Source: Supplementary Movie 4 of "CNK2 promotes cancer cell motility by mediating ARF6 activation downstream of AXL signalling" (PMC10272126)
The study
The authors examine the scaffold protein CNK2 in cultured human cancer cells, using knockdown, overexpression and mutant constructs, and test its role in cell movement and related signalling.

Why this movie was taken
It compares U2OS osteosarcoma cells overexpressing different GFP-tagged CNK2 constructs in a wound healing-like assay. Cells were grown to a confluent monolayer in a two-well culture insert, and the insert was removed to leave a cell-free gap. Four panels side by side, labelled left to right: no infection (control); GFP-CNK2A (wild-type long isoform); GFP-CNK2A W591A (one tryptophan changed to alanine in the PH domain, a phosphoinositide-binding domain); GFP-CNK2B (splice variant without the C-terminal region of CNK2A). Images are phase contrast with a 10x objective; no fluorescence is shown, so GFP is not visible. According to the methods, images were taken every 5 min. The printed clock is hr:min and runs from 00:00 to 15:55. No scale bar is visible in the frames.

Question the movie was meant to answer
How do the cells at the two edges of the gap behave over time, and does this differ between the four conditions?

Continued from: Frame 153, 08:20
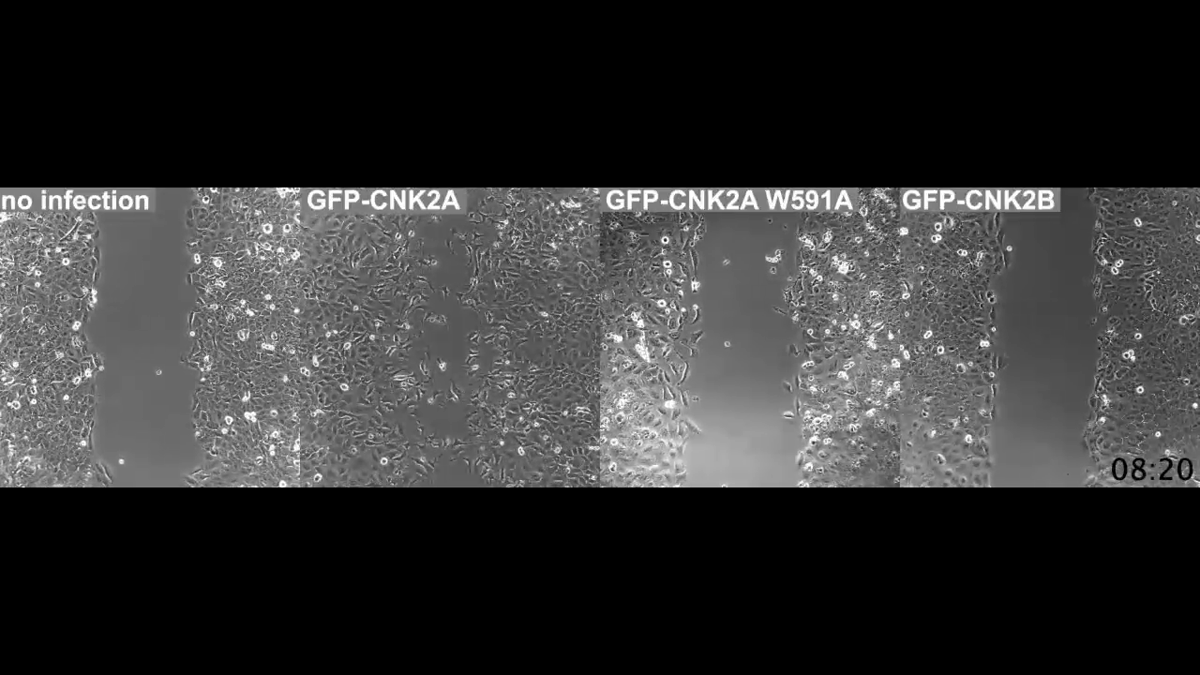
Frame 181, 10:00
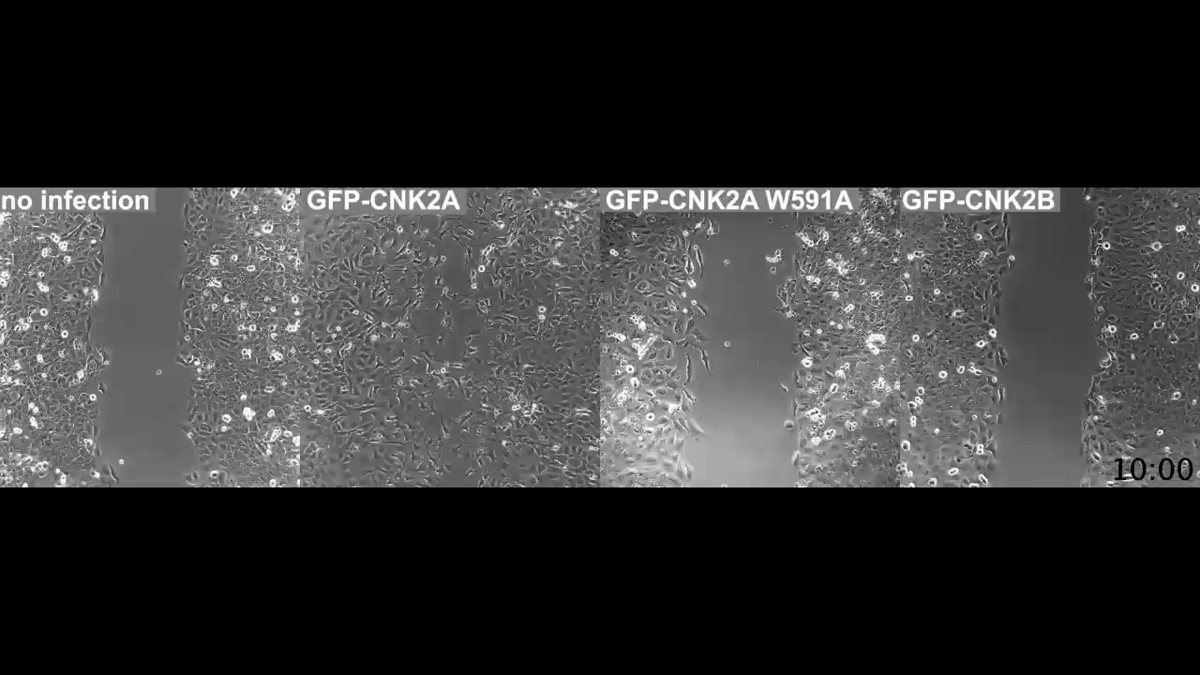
The CNK2A cells now bridge most of their gap. Leaders from the two sides meet and intermingle across its lower half, leaving mainly a narrow, broken lane above. They settle as spaced, spread cells with no clear border between the sheets, so free space, the directional cue, is probably running out and crawling should become less directed.

The CNK2B sheet facing W591A is dividing actively. One cell at its front is round by 08:40, a pair by 09:10, elongating by 09:40 and flattened by 10:00; deeper cells follow similar courses. Many of its bright round cells are therefore mitotic, and these cells proliferate while their front gains about a quarter of a cell length. Slow closure here is thus unlikely to reflect a general loss of viability, and active division in the sheet does not by itself make its front move as CNK2A fronts did.

Control fronts gain slightly more, about a third of a cell length each, still far behind CNK2A. In W591A, a few edge cells stretch into the gap ahead of their neighbours, but the fronts as a whole gain only about a fifth of a cell length.

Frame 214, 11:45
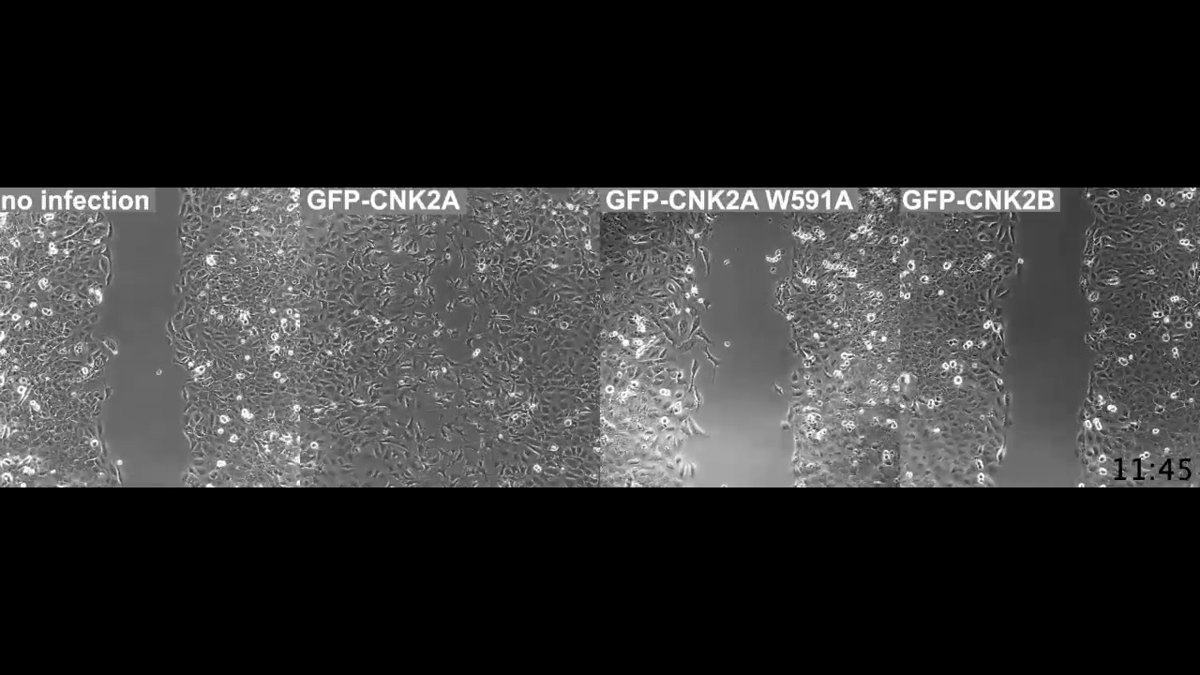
The CNK2A cells have moved from closing a gap to redistributing within a shared, loose monolayer: crawlers from both sides narrow and break up the remaining upper lane. Patches of bare substrate persist among the cells, so space is probably being shared out by short, less aligned moves, with contact limiting further directed advance.

Control and CNK2B cells move up along most of their borders in this interval, gaining about 0.4 to 0.5 of a cell length per front, their best pace so far. This is slow but genuine collective advance, not only local bulging. W591A gains less, about a third of a cell length: a splayed group of elongated cells reaches ahead of one front, but neighbours do not follow in a broad advance.

Division continues behind these slow fronts. In the CNK2B sheet facing W591A, one cell rounds up around 10:30, is a pair by 11:10 and loses its halo by 11:45; another is paired by 10:50 and flattened by 11:30. A W591A cell also rounds by 11:10 and pairs by 11:30, so some of these cells still cycle, although a ring-like cluster of bright cells largely breaks up by 10:50, probably by detachment. Slow migration there is therefore not simply failed proliferation.

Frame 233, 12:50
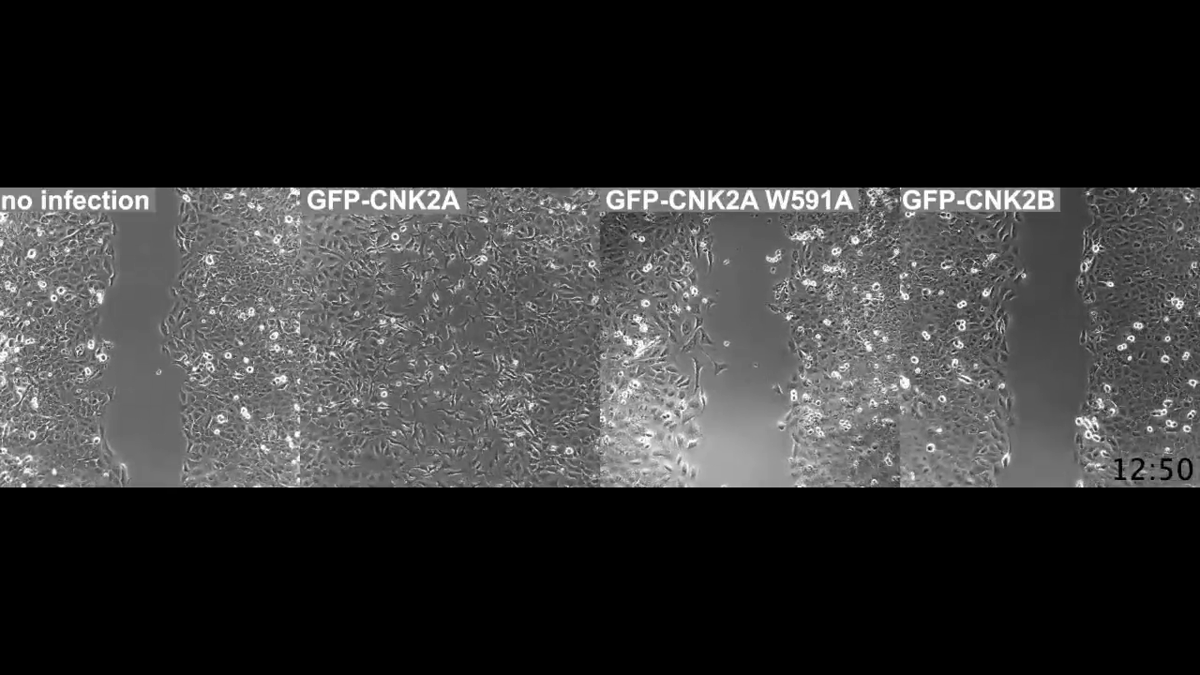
The CNK2B sheet on the far side of the gap from W591A now shows a burst of division, while its front gains only about a fifth of a cell length. One cell there is round by 11:55, a pair by 12:05, and elongating with a fading halo by 12:30 to 12:40. Two others nearer the top round up around 12:15 to 12:30 and are pairs by 12:50. Rounding to cleavage thus takes roughly half an hour or less, followed by re-spreading, as expected for a normal mitosis. A front cell also rounds up by 12:30, joining a bright cluster at the border. Rounding temporarily removes a cell from crawling, probably by dismantling most of its adhesions, but so few cells are round at once that this hardly explains the slow front.

Control and W591A fronts gain about as little, each gap narrowing by 7%. In W591A, one leader crawls well ahead of the splayed group while a long, thin process still ties it to its neighbours; by 12:50 it pulls in its trailing arm and becomes a compact, fan-like cell alone in the gap. CNK2A cells keep redistributing within their shared monolayer, and their residual upper lane fills only slightly.

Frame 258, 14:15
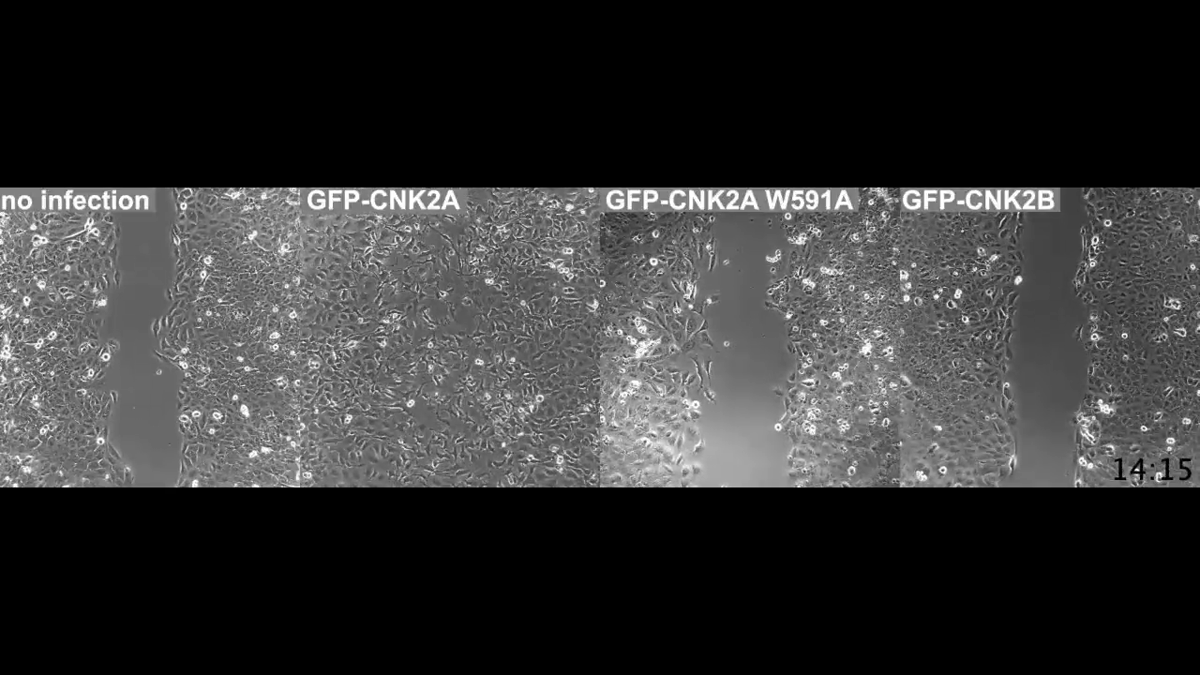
The CNK2B sheet facing W591A continues to divide while its front gains only about a fifth of a cell length, so CNK2B cells can remodel adhesions quickly during mitosis without gaining much ground. One cell well behind that front rounds by 13:20, forms a pair by 13:45, elongates by 14:00 and flattens by 14:15; another is paired by 13:20 and mostly flattened by 14:00. In the sheet across the gap, many of the bright cells lose their halo by 13:30, as expected for daughters rebuilding integrin adhesions after division.

W591A cells still protrude and crawl, but the splayed, separate leader no longer stands apart ahead of its front from about 13:20. An elongated cell lies along the border instead, so it probably turned back or rejoined its neighbours, pointing to poor directional persistence in that cell. The control cells advance most among the three open gaps: theirs narrows by about a seventh, against 5 to 8% for W591A and CNK2B. On one side, an arc of elongated control cells leans out ahead of the rest, so uninfected cells can also form local leaders. CNK2A cells mainly rearrange within their closed gap, where small bare patches persist.

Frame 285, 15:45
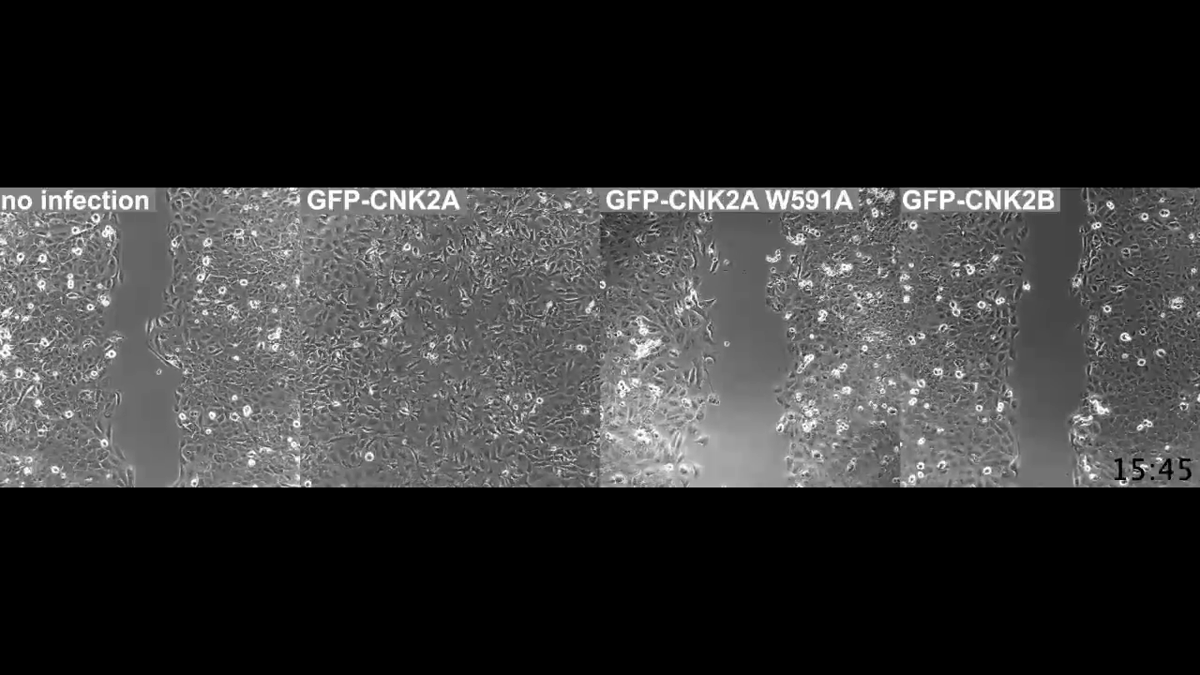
The CNK2B cells nearest the W591A panel go through a cluster of near-simultaneous divisions while their front stays almost still, so a normal-looking cell cycle does little to close this gap. One cell is round at 14:15, a pair by 14:40, elongating by 15:00 and flat by 15:15. Three others are rounding or round at 14:30 and paired by 15:00, then lose their halo at different rates: one by about 15:15, one by 15:30 to 15:45, while the last is still elongating at 15:45. More cells round up by 15:30. The daughters settle where they were born, probably because crowded neighbours leave little free edge to polarise toward.

The control gap still narrows by about a tenth, with an arc of edge cells leaning further in from one side. W591A cells stretch at the edge without broad following, and their gap narrows by only 3%, the slowest pace that culture has shown since it began to advance. CNK2A cells share an almost continuous monolayer, the old lane now hard to distinguish. The contrast with W591A and CNK2B supports migration-promoting activity needing the PH domain and C-terminal region, if expression is comparable.

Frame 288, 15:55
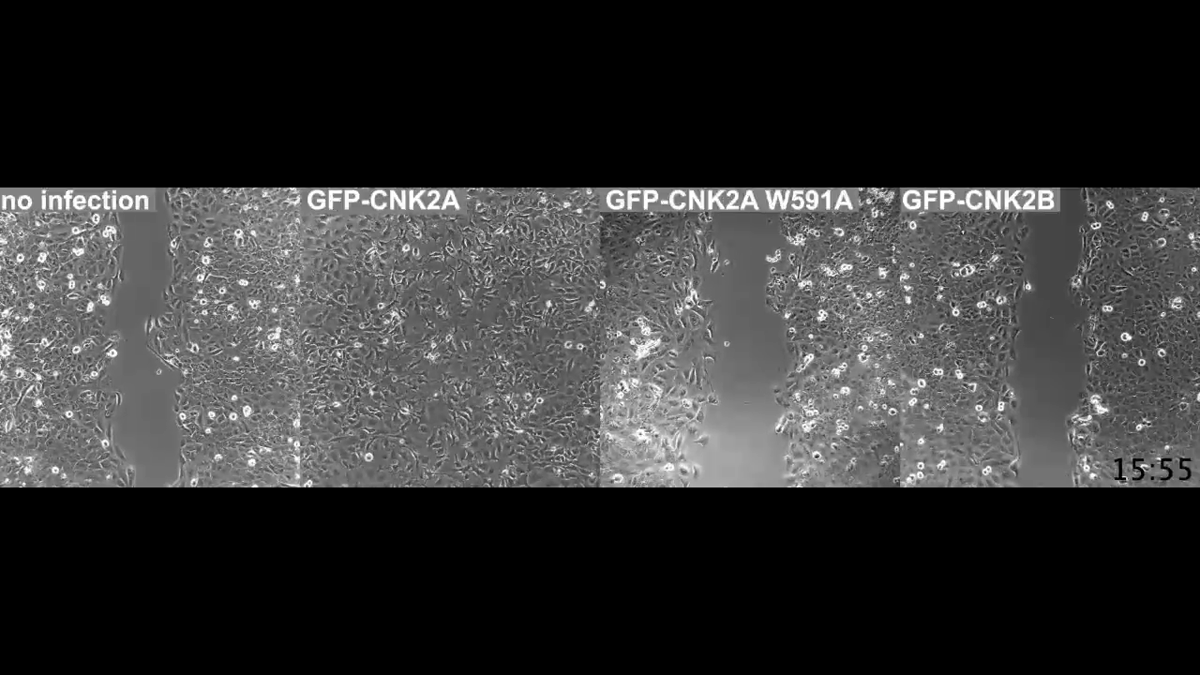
The cells end the movie dividing but not migrating measurably: none of the four cultures shifts its front in these ten minutes. In the CNK2B sheet facing W591A, one round cell is a pair by 15:50 and another by 15:55, while an older pair nearby loses much of its halo as the daughters probably rebuild adhesions. Cleavage thus shows within a single imaging interval, whereas re-spreading takes longer. In the adjoining W591A sheet, cells newly round up by 15:50 and 15:55, probably entering mitosis, so its bright population includes cycling cells, although the persistent bright cluster across the gap may still be unhealthy.

After almost 16 hours, CNK2A cells share a nearly continuous monolayer, while the control, CNK2B and W591A gaps are about 63%, 58% and 53% closed. CNK2A therefore probably promotes crawling, and the wild-type advantage is absent when the PH domain is mutated or the C-terminal region is missing, although the sheets keep dividing. Expression levels and replicate fields remain the key checks.

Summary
U2OS cells close the gap by crawling. Free space probably biases protrusion forward, while new adhesions and rear release carry each cell on; these steps are not resolved here. All fronts hold still at first, but CNK2A cells start after about 00:25 and crawl fastest between 01:05 and 02:30, at roughly two thirds of a cell length per hour at each front, loosening into ragged borders. By 06:20 they have closed about 70% of their gap, against 19 to 23% elsewhere. Elongated cells in the rows behind the CNK2A front mostly point toward the gap from 02:30 onward, and bare substrate opens among them around 07:25-08:20. Leaders from both sides intermingle by 10:00, and a nearly continuous monolayer forms by 15:45.

Control, W591A and CNK2B cells crawl slowly but steadily, mostly behind more continuous fronts, fastest between about 04:30 and 11:45. By 15:55 their gaps are about 63%, 53% and 58% closed. W591A slows most after 12:50. W591A cells occasionally send out leaders, one of which rejoins its border around 13:20. Divisions occur in CNK2A, W591A and CNK2B sheets, so proliferation alone does not explain the CNK2A advantage.

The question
Both edges advance inward in every condition, but CNK2A cells move much faster. The lead is measurable by 01:05 (about 8% closed against 1 to 3%), plain by 02:00 (23% against about 4 to 5%) and large at 06:20; 11:45 and 15:55 show their gap bridged while the other three stay open. W591A started with a wider gap, and its absolute advance is about a tenth below control's; CNK2B's is close to control. The movie therefore clearly answers the comparison for these fields. It only partly answers the mechanism: the result fits a requirement for an intact PH domain and the C-terminal region, but it shows neither expression, localisation, signalling nor replicates, and the CNK2A sheet held fewer rounded cells from the start. The same study's knockdown-rescue movies agree in direction: after about 16 hours, cells rescued with CNK2A have closed about 65% of their gap, against about a third with CNK2B and a quarter with W591A.

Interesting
First, the CNK2A advantage is greatest early: its fronts move about six times faster than the others between 01:05 and 01:55, but only about twice as fast between 04:30 and 08:20, partly because the others speed up. CNK2A may shorten the lag before edge cells polarise as well as speed crawling. I am fairly sure of the timing, not the cause, and late CNK2A speed may be limited by meeting cells from the other side. A wider gap and single-cell tracking from insert removal, with Rac activity imaging, would separate onset from speed.

Second, CNK2A cells disperse, and rows well behind the edge align with the gap. CNK2A may weaken cell-cell contacts or contact inhibition. I am fairly sure of the dispersal, not its cause; thinning could simply follow fast leaders. Density-matched sheets, sparse single-cell tracking and junction staining would test it.

Third, bright round cells are sparser in the CNK2A sheet at 15:55, but already at 00:00. This could mean fewer mitoses, stronger attachment, less death or just a healthier plating. Confidence in the cause is low, since round cells are mixed. Nuclear tracking with mitotic and death markers, plus a repeat with division blocked, would test it.

Fourth, W591A cells form splayed leaders (11:45), but one later rejoins its border and the front nearly stalls. The mutant may support protrusion without directional persistence; confidence is low because few cells did this, and control cells also form a local arc of leaders. Tracking persistence at matched expression, with membrane-protrusion and phosphoinositide imaging, would test it.

